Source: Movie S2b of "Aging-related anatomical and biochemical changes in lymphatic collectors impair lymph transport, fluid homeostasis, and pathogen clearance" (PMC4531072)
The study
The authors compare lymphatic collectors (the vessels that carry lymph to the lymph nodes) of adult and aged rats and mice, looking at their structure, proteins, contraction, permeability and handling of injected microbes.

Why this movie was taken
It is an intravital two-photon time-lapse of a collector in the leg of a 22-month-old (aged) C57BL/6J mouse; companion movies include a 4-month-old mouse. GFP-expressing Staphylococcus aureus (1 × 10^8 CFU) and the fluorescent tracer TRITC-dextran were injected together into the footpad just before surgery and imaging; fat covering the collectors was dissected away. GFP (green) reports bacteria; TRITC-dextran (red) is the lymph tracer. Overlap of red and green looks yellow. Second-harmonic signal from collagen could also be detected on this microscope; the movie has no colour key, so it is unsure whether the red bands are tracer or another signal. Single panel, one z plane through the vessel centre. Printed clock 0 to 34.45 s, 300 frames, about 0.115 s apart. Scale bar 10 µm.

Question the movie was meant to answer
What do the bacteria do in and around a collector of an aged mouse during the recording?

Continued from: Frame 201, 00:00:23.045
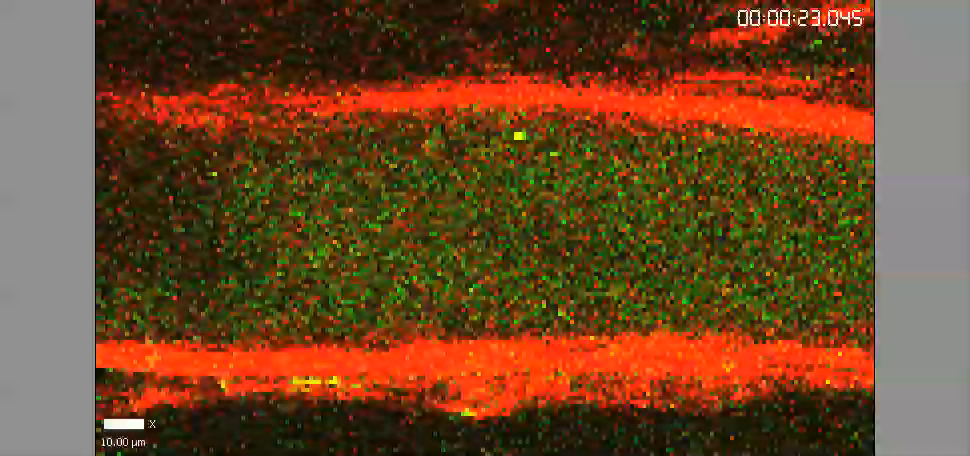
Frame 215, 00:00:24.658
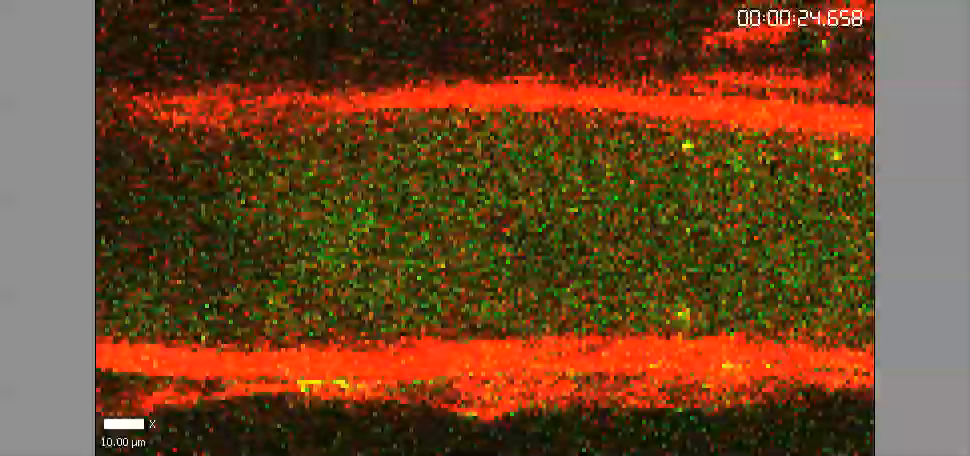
Lymph carries a fresh group of bacteria or small clumps along both sides of the collector, and none of this moving cargo sticks. Two particles 6-7 µm from the facing lining can be followed from 23.85 to 24.66 s, covering about 98 and 88 µm (roughly 120 and 110 µm/s). On the streaked side, another 5-8 µm out holds about 127 µm/s from 23.97 s. A probable mid-lumen match gives about 325-335, so the laminar stream is unchanged.

The expected breathing-like jolt comes at about 23.4 s. The external spot jumps some 8 µm downstream, returns more than half that distance by 23.85 s and most of it by 24.08 s, fitting viscoelastic recoil. The earlier slow particle seems to quicken to about 125 µm/s across the jolt; allowing for the tissue shift leaves roughly 100, so vessel and lymph probably moved together.

The fixed spot at the streaked lining jumps downstream with the wall and settles back by about 24 s while cargo slides by, so it is anchored to the vessel, whether bacterial or not. The lumen shows no sustained narrowing, and no particle visibly crosses the wall.

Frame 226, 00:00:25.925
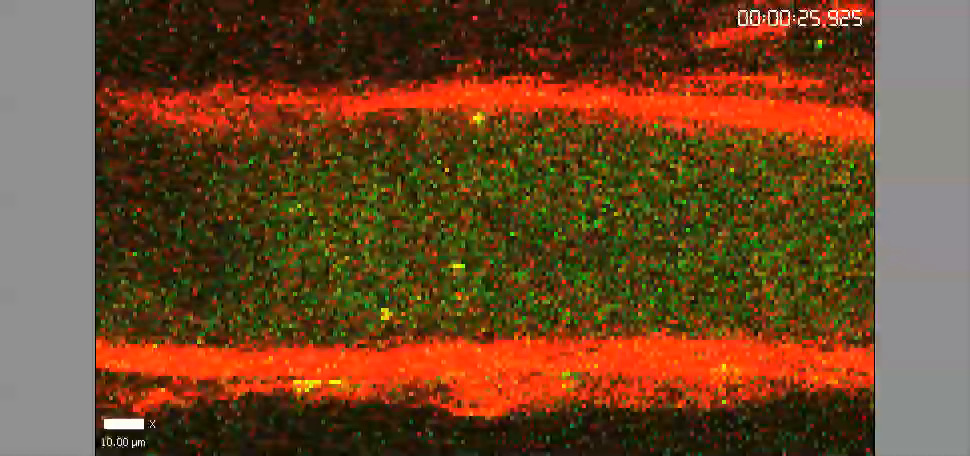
Lymph gives a clear fast track: one particle, probably a bacterial clump, covers about 65 and 74 µm between 24.89 and 25.35 s (roughly 300 µm/s). It stays 17-21 µm from the facing lining as the wall curves, as laminar flow requires, and its speed is close to the roughly 315 µm/s a parabolic profile predicts there.

Only 2-3 µm from that same lining, a particle advances about 14 µm from 25.70 to 25.93 s, near 60 µm/s. That is what free cargo should do at that depth, so wall drag is enough and adhesion need not be invoked. On the streaked side, two particles run past each other: one about 15 µm from the lining covers some 60 µm in this time, near 265 µm/s, while one about 4 µm out moves only 13 µm in one frame, near 110 µm/s.

A GFP-channel spot within the streaked wall at 25.93 s has held its place in the tissue through earlier jolts, so it is not a bacterium caught crossing. The outer streak and external spot creep about 1 µm upstream; the next breathing-like jolt has not yet appeared.

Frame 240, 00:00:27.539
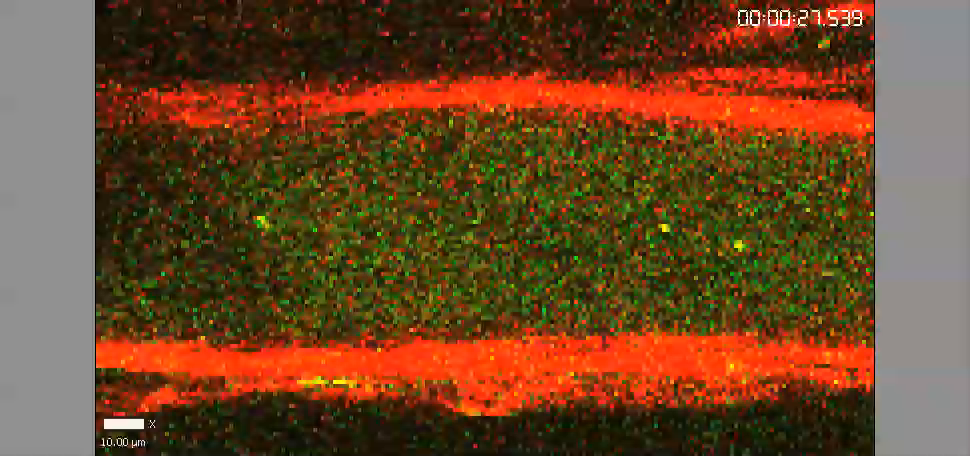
Lymph keeps the near-wall bacterial cargo sliding past the endothelium even through a breathing-like jolt. The particle 2-3 µm from the facing lining moves another 13 µm by 26.16 s, about 60 µm/s. Probable sightings 3-4 µm from that lining after the jolt imply roughly 65-75 µm/s, so it neither lodged nor turned into the wall. On the streaked side, particles about 5 and 16 µm out run at roughly 105 and 275 µm/s. Later near-axis tracks give about 330-360, so axial flow is unchanged.

At 26.50 s the facing wall looks thick, with thin fibres outside it and extra GFP-channel streaks in the streaked wall. All are gone by 26.73 s, as expected if another plane swung into focus. The outer streak and external spot sit about 6 µm downstream, then return at a slowing rate. The last two jolts each came about 3 s after the one before, perhaps because breathing has slowed under anaesthesia.

The GFP-channel spot within the streaked wall is displaced and returns with the tissue, so it is bound there. No crossing is visible.

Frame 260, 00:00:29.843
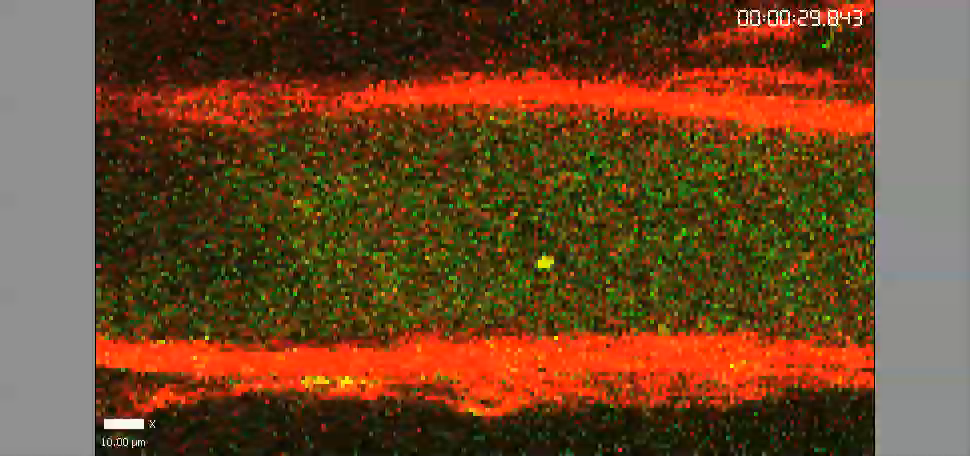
Lymph continues to clear bacteria or clumps through the collector. Bright particles about 18 µm from the streaked lining occupy nearly the same place at 28.35 and 29.84 s, but they are separate passages: each can be followed across the field in about half a second, at roughly 290 µm/s. Two near-axis matches, 27.54-27.88 s and 28.69-29.04 s, give about 320 and 350 µm/s, the second including some tissue displacement, so axial flow is unchanged. At the streaked lining the faint spot stays where it was, and a fainter one about 11 µm upstream also keeps its place. They move together with the tissue, so both are anchored to the wall, as held bacteria or fluorescent structures.

The breathing-like jolt begins at about 28.9 s, when the bulge is thrown some 40 µm downstream, much as in earlier jolts. By 29.04 s the facing wall still looks thick and about 12 µm of the shift remains; by 29.50 s the wall profile has recovered and most of the shift is gone. The roughly 2.5 s interval weakens my suggestion that breathing had slowed. No sustained narrowing or wall crossing is visible.

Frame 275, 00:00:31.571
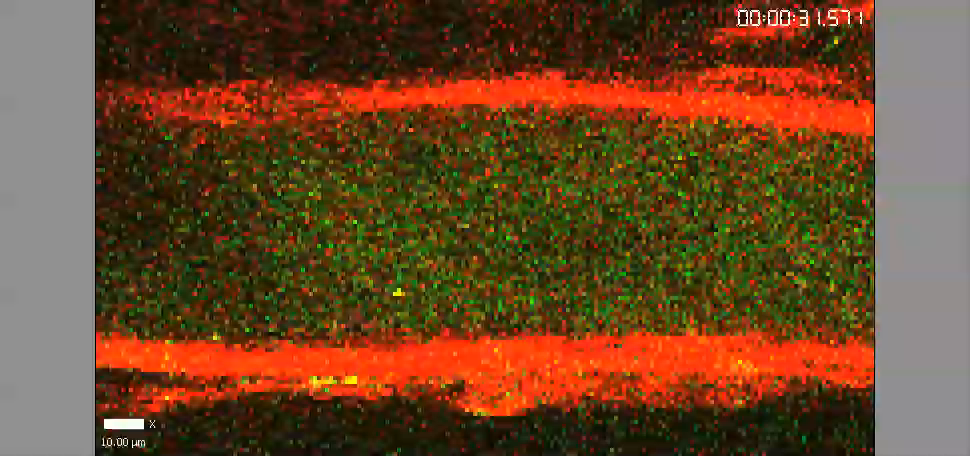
Lymph again carries a probable bacterial clump past the endothelium of the streaked wall without capture. From 30.19 to 30.65 s it covers two steps of about 28 and 27 µm, a steady 120 µm/s or so, following the wall 5-8 µm from the lining. That matches earlier cargo at this depth, so the slow layer is unchanged. The clump seen at 29.84 s is swept on and out by 30.19 s, and a new particle at 31.57 s has moved about 24 µm since the previous frame, near 210 µm/s; neither is arrested.

At 31.00 s the breathing-like jolt makes the facing wall thick, while the streaked wall bows outward and its bulge lies roughly 40 µm downstream of its usual place. The edge of the luminal haze shifts similarly. Earlier jolts reached much the same size at their peaks, so this is one more cycle of a regular movement. The profile is back by 31.34 s, with the outer streak only 2-3 µm downstream, too quick for a typical lymphatic contraction. No particle visibly crosses the wall.

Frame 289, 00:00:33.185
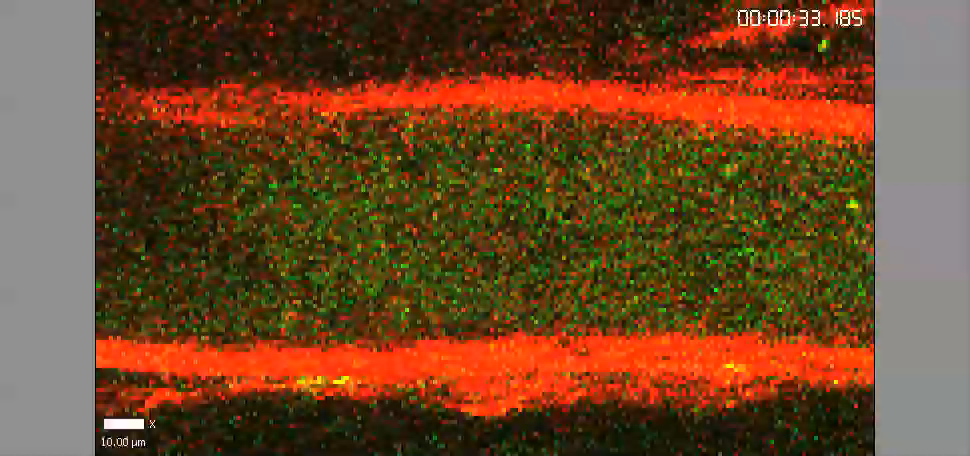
Lymph carries further bacteria or small clumps through the quiet phase between breathing-like jolts, and none of this cargo stops. The particle seen at 31.57 s advances another 48 µm by 31.80 s, near 205 µm/s about 10-12 µm from the streaked lining, so it was not arrested. A particle near the axis then moves at about 340 µm/s between 32.15 and 32.38 s, and another beside it is probably slightly slower. Matches 18-20 µm from the facing lining give about 270-275 µm/s, slightly below the simple parabolic prediction. The layered stream is essentially unchanged.

The outer streak, bulge and external spot creep about 3-4 µm upstream together, consistent with tissue recoil. A GFP-channel spot within the streaked wall and the faint spot at its lining persist and drift slightly with them instead of advancing across, supporting tissue-bound sources, bacterial or autofluorescent. The lumen stays wide, so no local contraction appears, and no particle visibly crosses the wall.

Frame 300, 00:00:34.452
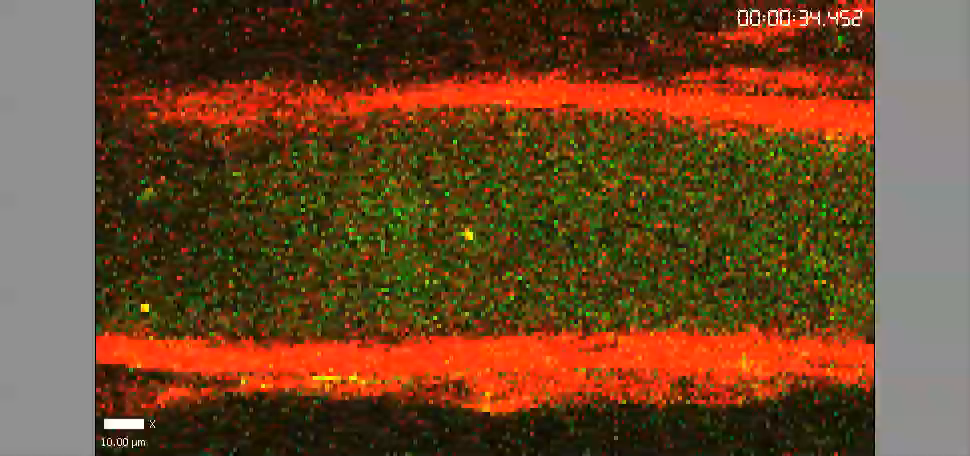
Lymph carries bacteria or small clumps past the endothelium to the end of the recording. One particle about 2-3 µm from the facing lining advances roughly 16 µm from 33.42 to 33.65 s. At about 70 µm/s, it matches free cargo seen earlier at that depth.

At 33.88 s the streaked wall has jumped some 35 µm downstream while the facing wall looks unmoved; by 33.99 s both are displaced. The jolt probably struck mid-scan, as in the one-sided change near 4 s. Recovery by 34.22 s, with only about 4 µm left in the streak and external spot, again favours breathing over contraction.

Across 34 s this aged collector therefore transports cargo in layered flow, with no capture of moving cargo, visible crossing or clear contraction. The faint spot at the streaked lining has stayed put from the first second to the last and could be a bacterium already held there. Signal in and outside the wall could mean earlier bacterial escape. Autofluorescence remains possible for both. One plane could miss slow or rare events, and ageing's effect needs the younger mouse.

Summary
A lymphatic collector carries lymph from tissue to node inside a tube of endothelium, muscle and matrix. Throughout this recording, lymph swept bright particles, probably *S. aureus* or small clumps, one way through an open lumen about 55 µm wide. Near-axis cargo moved at roughly 300-370 µm/s (1.15-1.38, 5.65-5.88, 18.67-19.01, 32.15-32.38 s). Cargo about 3 µm from the lining moved at about 70 µm/s (10.95-12.56, 33.42-33.65 s). Neighbouring particles at different depths separated as they travelled (15.20-15.44 s). This fits laminar flow, with wall drag alone slowing the outer cargo.

Fourteen brief jolts, 2-3 s apart, each threw the vessel some 35-45 µm downstream at their peak; the tissue then recoiled upstream, fast at first. Many jolts showed the lumen 10-20% narrower for a single frame with the facing wall thick, and never longer, so the jolts are probably breathing that shifts the plane, and the flow was probably driven from elsewhere. Between jolts the resting position crept about 5 µm downstream over the movie.

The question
Partly answered. Inside the vessel, probable bacteria travel with lymph and slide past the endothelium; no moving particle was seen to stop, including one followed 3 µm from the lining (10.95-12.56 s). One faint spot within about 2 µm of the streaked lining stays from the first second to the last, with a fainter one about 11 µm upstream. Both move only with the tissue, so they are anchored there, but whether they are adherent bacteria or wall structures cannot be told. Around the vessel, the outer streak, several spots in the streaked wall and an external spot also persist from 0 to 34.45 s and move with the tissue. They could be bacteria that escaped before recording, or autofluorescent matrix or cells. No particle visibly crosses the wall. One plane and 34 s cannot exclude slow or rare escape. The companion movie of a 4-month-old mouse also has a bright spot beyond its wall, so such a spot alone does not show an effect of age.

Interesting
1. Most bright particles, and the outer streak, give strong signal in both channels, whereas GFP bacteria alone should give mainly one. The external spot is one exception, stronger in the GFP channel. In the 4-month-old mouse the cargo also looks double-labelled, so the overlap is not peculiar to age. The particles may be bacteria or clumps carrying dextran, autofluorescent cells, or detector bleed-through. Single-label injections and uninjected controls, with antibody staining afterwards, would test this.

2. The wall gives far more of the tracer-channel signal than the lumen. It may be collagen second harmonic, or dextran held in the wall after luminal tracer thinned out. I am unsure which. Imaging without dextran, or detuning the laser to shift the harmonic, would separate them.

3. The kymograph's GFP-channel signal at the bulge's outer edge seems to come and go, fading early in the movie but lasting between jolts from about 13 to 23 s. The spot itself persists between jolts: it slides past the sampled line as the tissue recoils, and the slow downstream creep later leaves it resting on that line. The jolts, about 24 per minute, are slow for mouse breathing, so deep anaesthesia or another motion is possible. Similar jolts about every 2-2.5 s appear in the 4-month-old mouse and the other aged movie, so they are not peculiar to this recording. Simultaneous respiration recording and volumetric imaging would test this.

